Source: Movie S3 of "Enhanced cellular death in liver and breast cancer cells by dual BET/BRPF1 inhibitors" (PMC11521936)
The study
The authors test small molecules from an acetylpyrrole-thiazole library, made as bromodomain inhibitors (bromodomains are protein modules that bind acetylated lysines), on cultured human liver and breast cancer cells, and study which bromodomains they bind.

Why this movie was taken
It is one of a set of time-lapse movies of the triple-negative breast cancer line MDA-MB-231, either untreated or given one of compounds 1 to 6. This one is listed as compound 2; the concentration is not stated. The match of file to caption rests on the XML, as no treatment label is seen in the frames. Single panel, grey label-free images from an Incucyte S3 (10x), with no fluorescent marker. Cells were imaged every 2 h. The printed clock runs from 2 d 8 h to 2 d 20 h; its zero point is not stated. Only about 6 frames are distinct. Scale bar 400 µm; field 1.75 x 1.29 mm.

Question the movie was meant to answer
What do the shape, number and condition of the cells look like over time with compound 2?

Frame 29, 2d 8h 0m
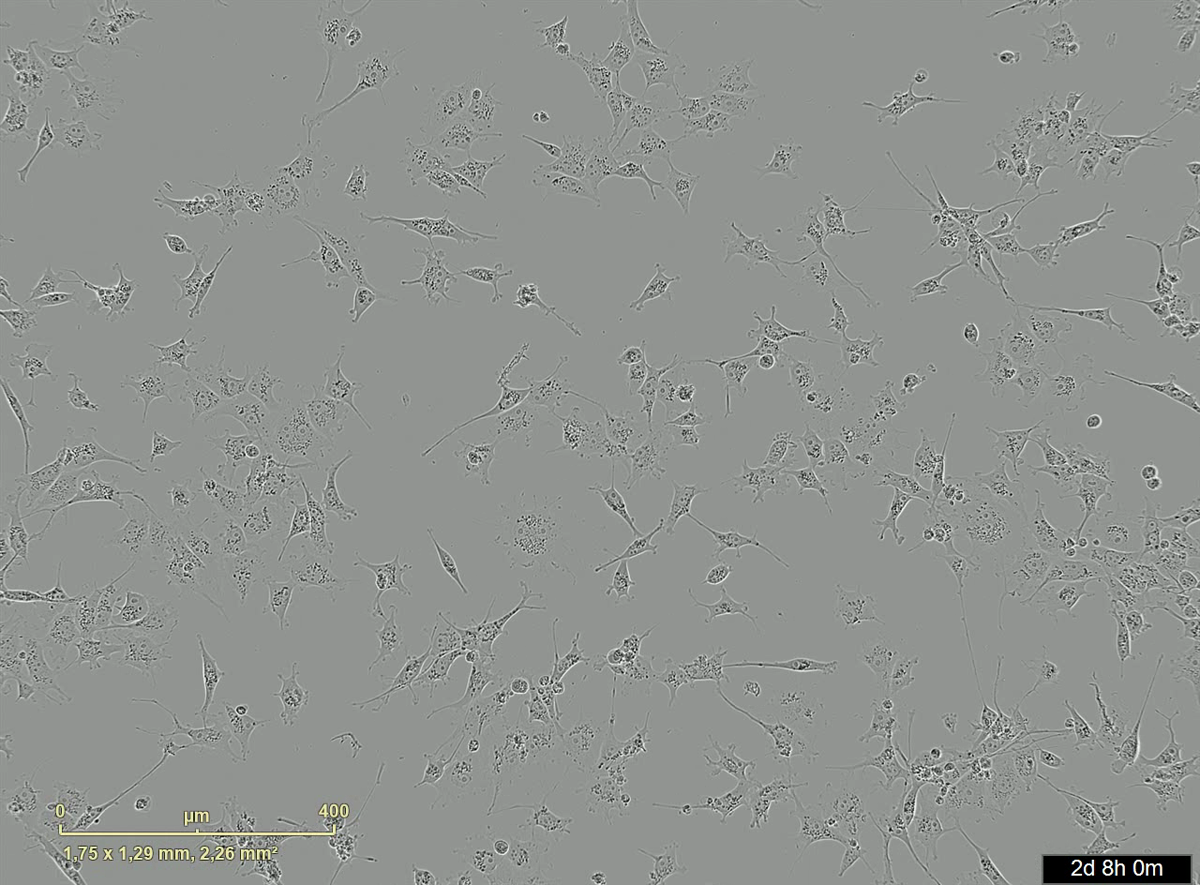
These MDA-MB-231 breast cancer cells are mostly alive and attached, but they are loaded with granules and have not closed into a sheet, as untreated cells at the same clock time have. The two cultures start about equally sparse, yet by now the untreated cells cover the whole field, while these cover only a third to a half of it. The line is mesenchymal: its cells normally grip the dish through integrin adhesions, extend actin-driven protrusions, crawl largely as individuals, and round up briefly to divide. Bromodomain proteins read acetylated lysines, many on histones, and help switch genes on; in other work, blocking the BET family lowers growth genes such as MYC, slowing division and sometimes killing cells. The deficit fits blocked division, cell loss or both, but compound 2's target cannot be read from these images.

Spindle and star-shaped cells lie among broad, thin ones, and some trail processes well over 100 µm long, probably tails whose rear adhesions have not let go. Coarse granules crowd around many nuclei, most strikingly in a few very large, flat cells. They were sparse early in the recording and are sparse in untreated cells, so they built up in this culture; they may be lysosomes, other vacuoles or lipid droplets, which label-free contrast cannot separate. Small round cells sit singly or on clusters. Smooth ones could be in mitosis, whereas lumpy ones could be dying or only loosely attached. One touching pair of balls at the edge of the field lies near where a spindle lay two hours before, so it may be a fresh division, or two cells that rounded and met.

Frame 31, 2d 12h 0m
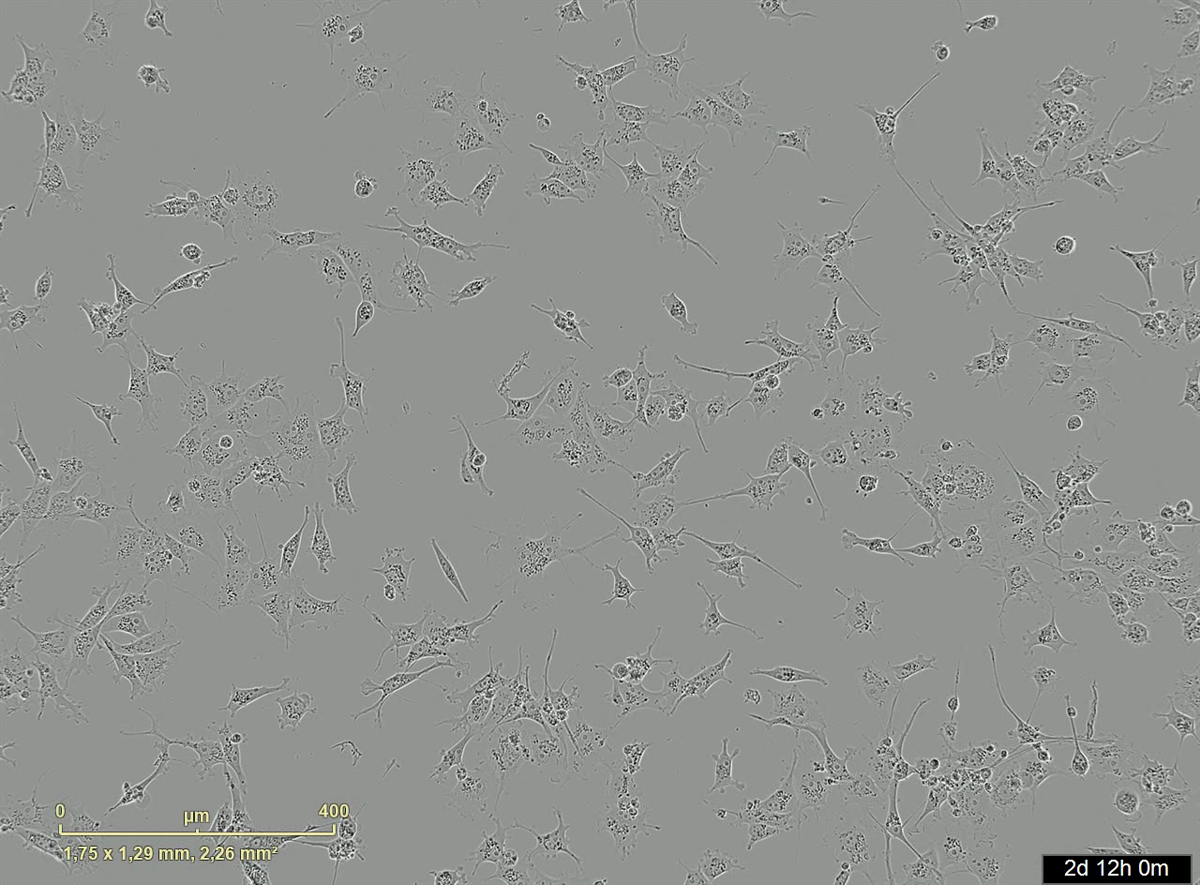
Over these four hours the cells mostly move and reshape, with no obvious loss of attached cells and no closing of the gaps. Near one cluster, a cell's tail of over 150 µm is gone, probably because its far adhesions let go and actomyosin drew it in. Elsewhere cells have put out new long processes. One very large, granular flat cell has crawled some 75 µm relative to fixed debris, and another has turned from a broad disc into a cell with several long arms. Their actin machinery and adhesion turnover, and the ATP they need, are therefore still working, so granularity alone does not mean a cell is dying.

Spindle cells have barely moved in places, so motility is uneven. A few round cells are newly visible, possibly entering mitosis or loosening their grip, and a few lumpy ones may be dying. The touching pair of balls at the field's edge has separated, yet both stay round. Sisters from a normal division usually flatten within a couple of hours, as they do in the untreated culture, so these either divided and failed to re-adhere or were never sisters. Granules remain around most nuclei, a lasting state that untreated cells at this time do not show. Too few divisions are visible to refill the gaps that untreated cells have already closed.

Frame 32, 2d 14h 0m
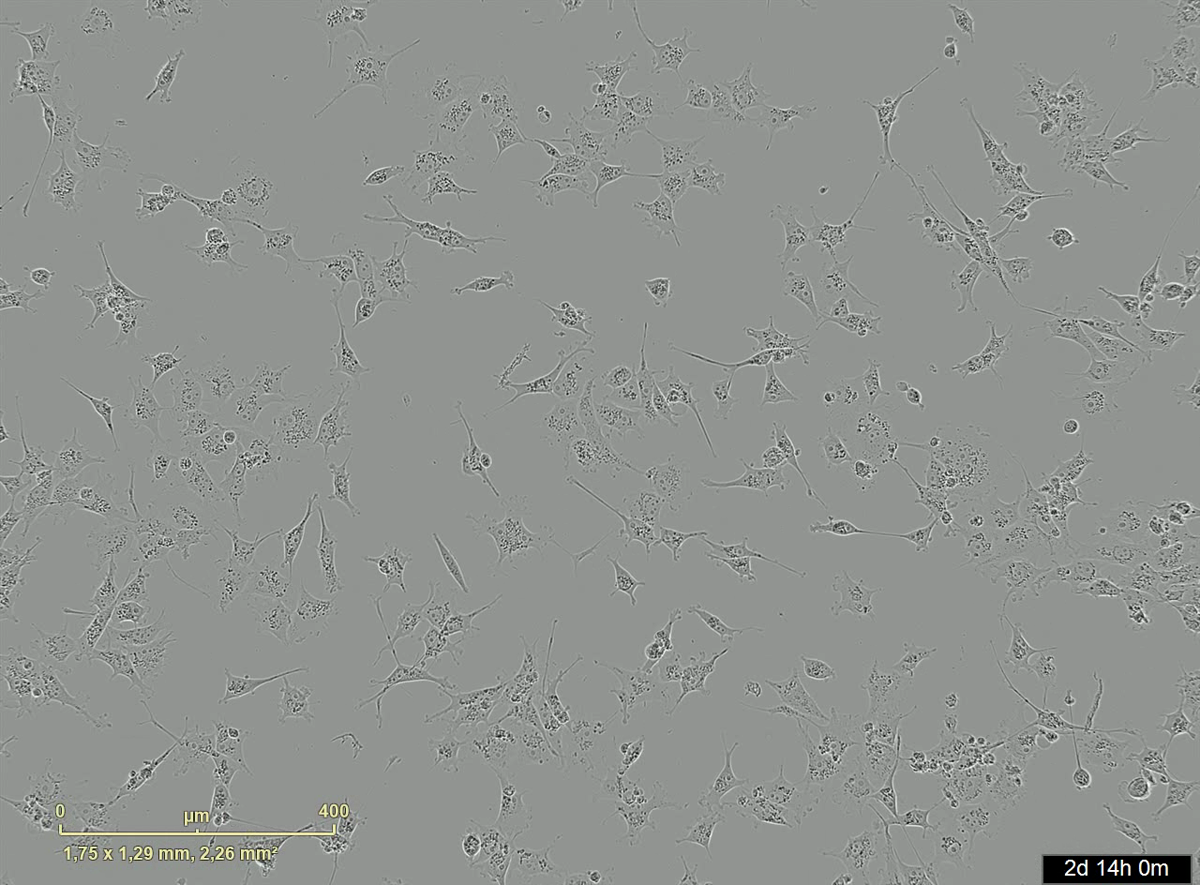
The cells keep remodelling their shape and adhesions without visible net growth or widespread death. Two isolated, lumpy round cells in the upper left have apparently been replaced by spindles at nearly the same places, most simply because they reattached and spread; one of them had been an angular, attached cell four hours ago. Even lumpy rounding is therefore reversible in some cells, though identity across a 2 h gap is not certain.

Two spindle cells that lay close together are now about 120 µm apart, joined by a thin strand. It could be a stretched tail or adhesive tether; a late division bridge is less likely, as no division was seen. Two long processes above the lower-right cluster have gone, probably retracted, while a teardrop cell there has rounded at the end of its stalk.

Other round cells remain round, longer than a typical mitosis of about an hour, and one right of centre can be followed back as a ball for about 20 h. This fits delayed division, poor attachment or slow dying. The largest flat cell remains spread and granular.

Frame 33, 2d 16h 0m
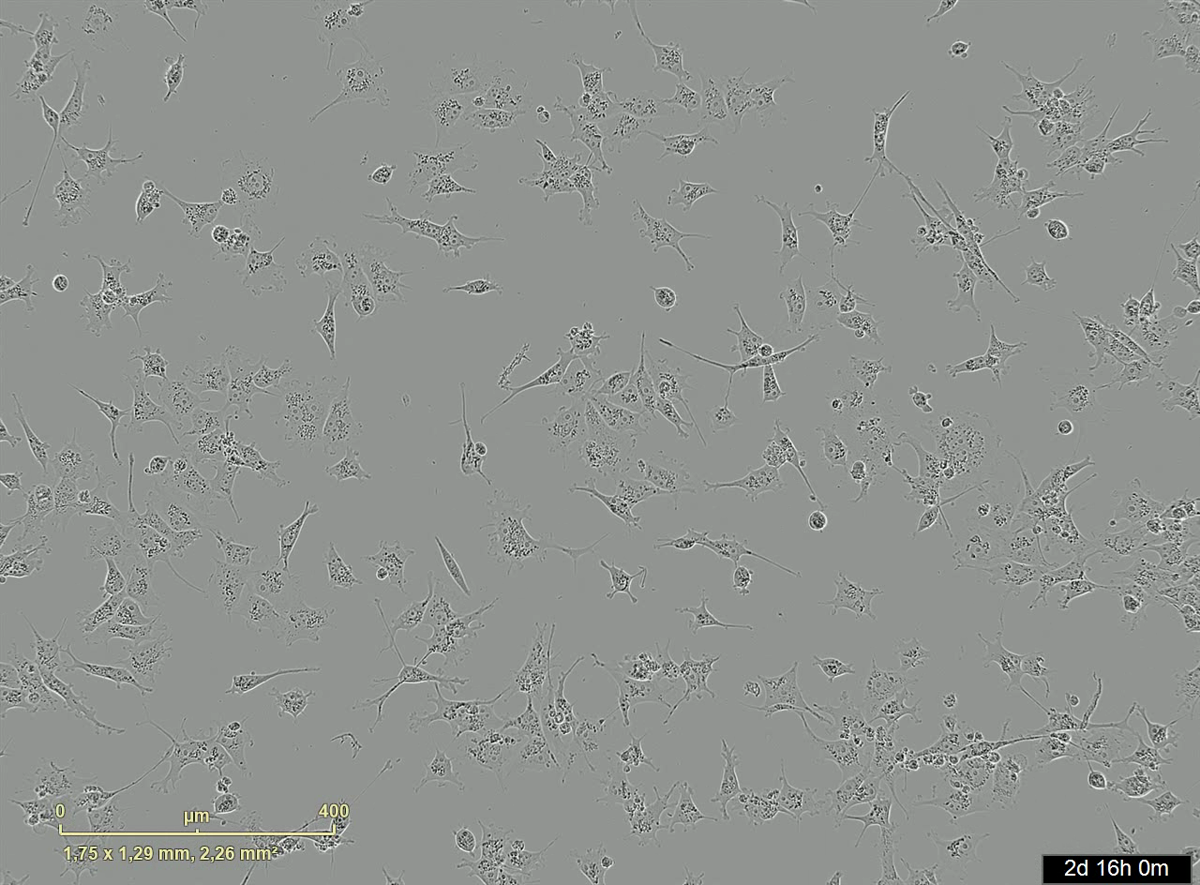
The cells are still exchanging attached and rounded states, with no clear rise in number or wave of death. Of the pair joined by a thin strand, the connection has gone: the left cell is now apparently a smooth ball, while its partner lies as a spindle beside the cluster below the largest flat cell. Adhesion loss could have freed the tether and let cortical tension round the cell; mitotic entry is also possible, but two hours between frames hides the order. Loss of the strand does not by itself rule out a late division bridge.

The large round cell at the lower right has apparently flattened into a granular, spiky cell without an obvious sister. It probably re-adhered, although slipping out of mitosis undivided is possible. The stalked cell nearby stays round, and a triangular cell near the upper centre has rounded too. In the lower cluster, elongated cells now form a long cable, so actin-based remodelling continues.

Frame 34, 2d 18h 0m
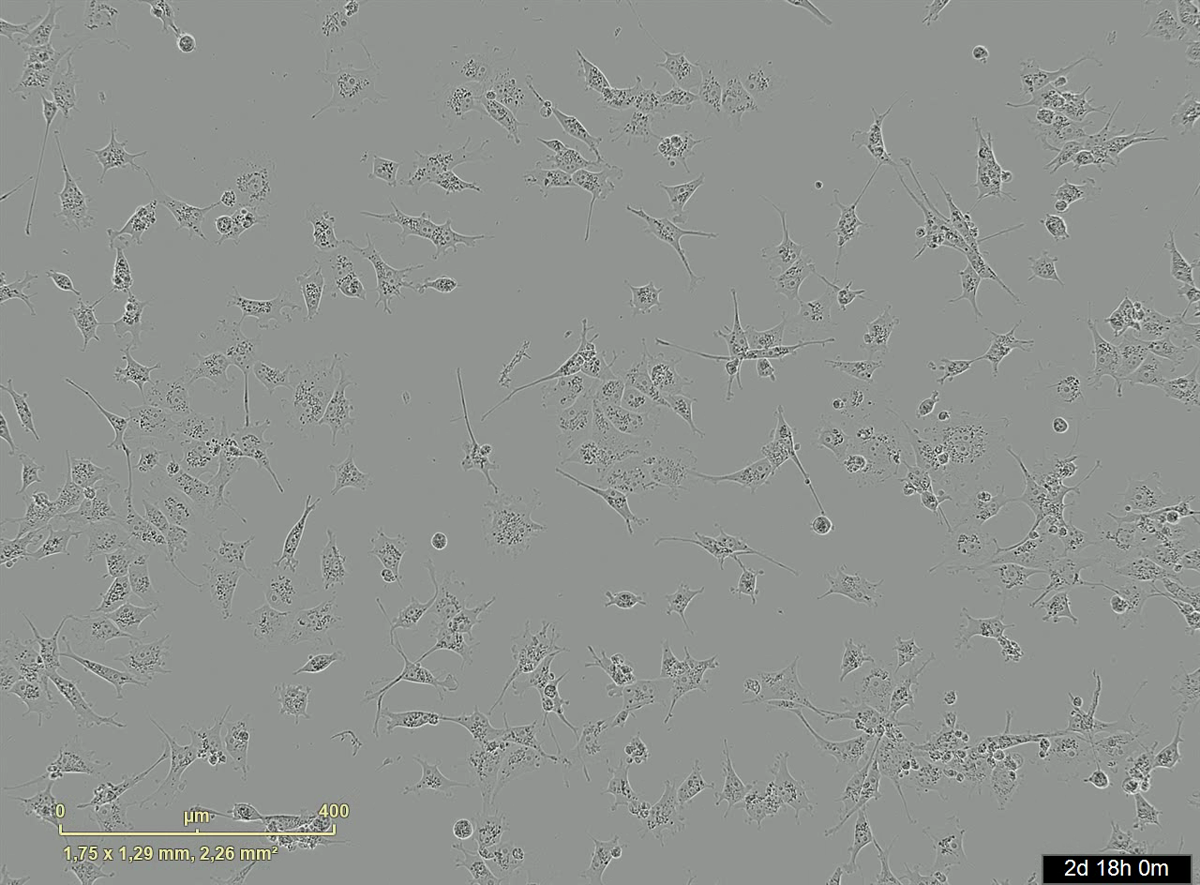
The cells keep cycling between gripping and releasing the dish, and reversal is the clearest pattern. The cell that had rounded near the upper centre is apparently spiky and spread again, and two round cells at the upper left now sit in place as a small spindle and a flattened cell. None has an obvious sister, so re-adhesion fits better than completed division, though exit from mitosis without division is possible. Conversely, a spindle left of centre has apparently become a ball.

Near the centre, a broad granular cell has lost its arm of about 90 µm, probably by adhesion release and actomyosin contraction. The former strand-linked ball stays round and now touches a neighbour's extended process, while the stalked cell has been round for at least two more frames. Such persistence suits mitotic delay, weak adhesion or slow death. One lumpy cell at the lower right has compacted, possibly dying, but widespread loss and net growth remain absent.

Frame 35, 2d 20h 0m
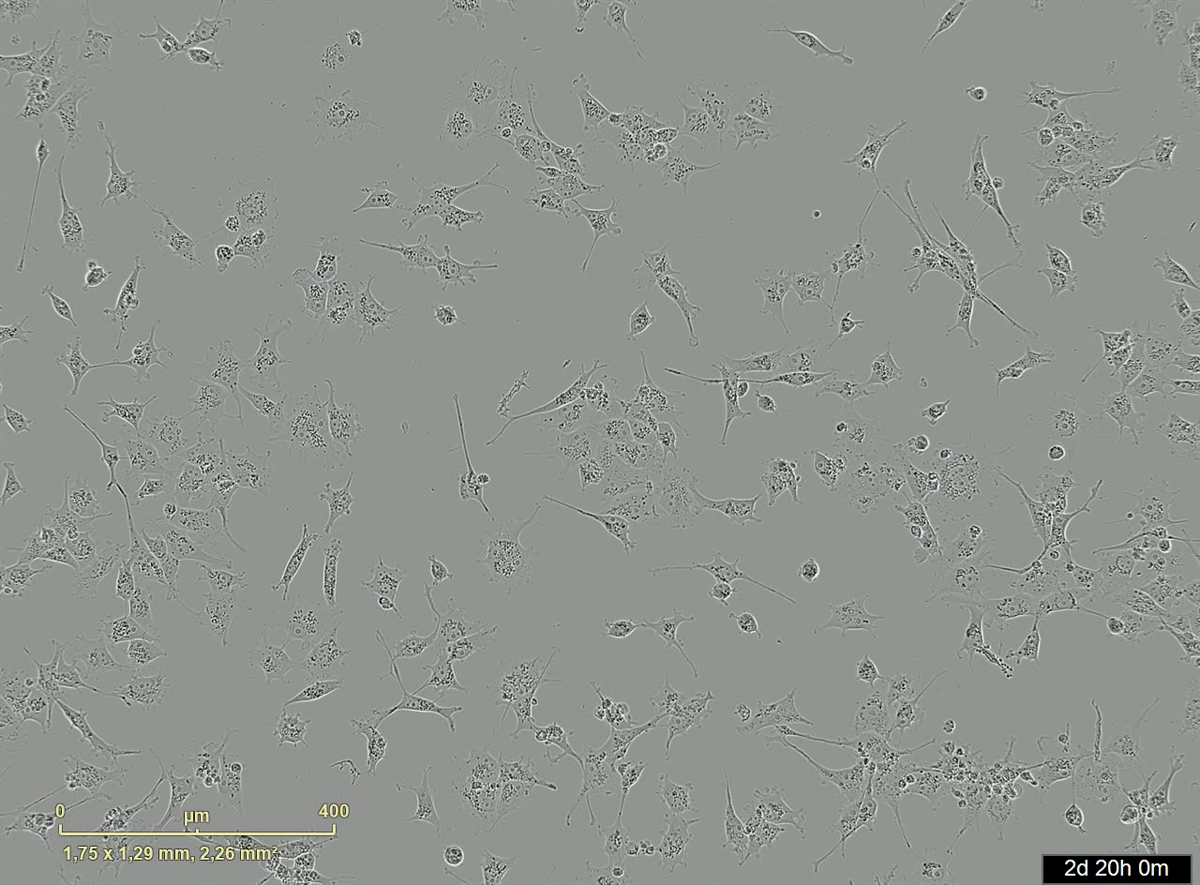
The cells are still swapping between gripping and letting go, with no wave of death and no clear gain in number. The whole field is offset by about 40 µm, so only movement relative to neighbours counts.

The neighbour touching the former strand-linked ball has withdrawn its roughly 100 µm process and become compact and granular, probably as its adhesions released and actomyosin contracted. The ball remains rounded but now looks lumpier and faintly spiky, suggesting blebbing or early re-adhesion. The stalked cell has swung sideways by some 35 µm while apparently still tethered, so its body grips weakly.

Left of centre, the newly rounded cell has regained small protrusions, while a star-shaped cell above the lower cluster has drawn in. At the upper left, a spindle that had rounded into a ball by 18 h is apparently a spindle again. The granular cell beside it was already touching the ball at 18 h, so this is one cell re-adhering rather than a division. Over these twelve hours, lasting granularity coexists with active remodelling. The untreated cells at this time form a closed, mostly smooth sheet, so the sparse, granular state goes with the treated culture, although one field of each cannot prove that compound 2 causes it.

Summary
MDA-MB-231 cells hold the dish through adhesions, push out actin-driven protrusions and pull in their rear by actomyosin contraction. From 2d 8h to 2d 20h the population stayed sparse, largely attached and granular, with no net growth and no wave of death: an automated count of cell-like patches stayed at about 225 to 240. Individual cells kept changing shape. By 12h a tail over 150 µm long had disappeared, new processes had formed and the largest flat cell had crawled about 75 µm. By 14h two spindles were linked by a thin strand; at 16h the strand was gone and one partner was apparently round. Several round cells flattened again without an obvious sister by 14h, 16h, 18h and 20h, so rounding was often reversible. A touching pair of balls at 8h may have been a division, but both stayed round for hours and no daughter pair was certain.

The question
Largely answered for shape and number. The recording starts at clock zero, though whether that is the moment of dosing is not stated. Both cultures begin with about 200 cell-like patches. Untreated cells more than double by 1d 18h and cover the whole field by 2d 8h, as mostly smooth cells with few granules. With compound 2 the count rises only to about 230 to 250 and then stays level, leaving a third to a half of the dish covered. The cells become spindles, stars, broad granular cells and some very large flat ones, with a minority rounded, and most stay attached and able to remodel. The state is milder than with compound 1, where most cells are rounded and shrunken by 2d 8h. Compound 3 cells also stay sparse but are less granular, so heavy granularity does not simply follow from low density. One field per condition, an unknown dose and no vehicle label limit the causal claim, and no image shows which bromodomain, if any, is involved.

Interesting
1. Prolonged rounding. One cell right of centre can be followed as a ball from about 1d 18h to 2d 20h, some 26 h. Earlier, smooth balls appear by 6 h and one stays round until about 24 h, with a lumpy granular mass near its place by 26 h; most untreated balls flatten or become pairs within about 2 h. Mitotic arrest is plausible, as are poor attachment and slow death. Confidence is high for the duration, low for the cause. Test with phospho-histone H3, a fluorescent histone, annexin V and imaging every 5 minutes.

2. Giant flat cells that still move. The largest travels about 120 µm from 8h to 16h, then settles. Very large flat cells are present in the first hours and in untreated cultures, so compound 2 need not create them, although they become more granular. They could be polyploid or senescent. Confidence is high for the movement and low for the cause. Test by tracking, DNA content and senescence-associated β-galactosidase.

3. Granules that build up in motile cells. They are few at first, clear by 1d 4h and lasting, and rare in untreated cells. They could be lysosomes, other vacuoles or lipid droplets. In other cancer cells, loss of BRD4 raises autophagy and expands lysosomes (PMC5446411), so a BET effect is one possible explanation, as is drug trapping in lysosomes. Confidence is high on accumulation, low on identity. Test with LysoTracker, BODIPY and an LC3 flux assay, alongside vehicle controls and compound washout.

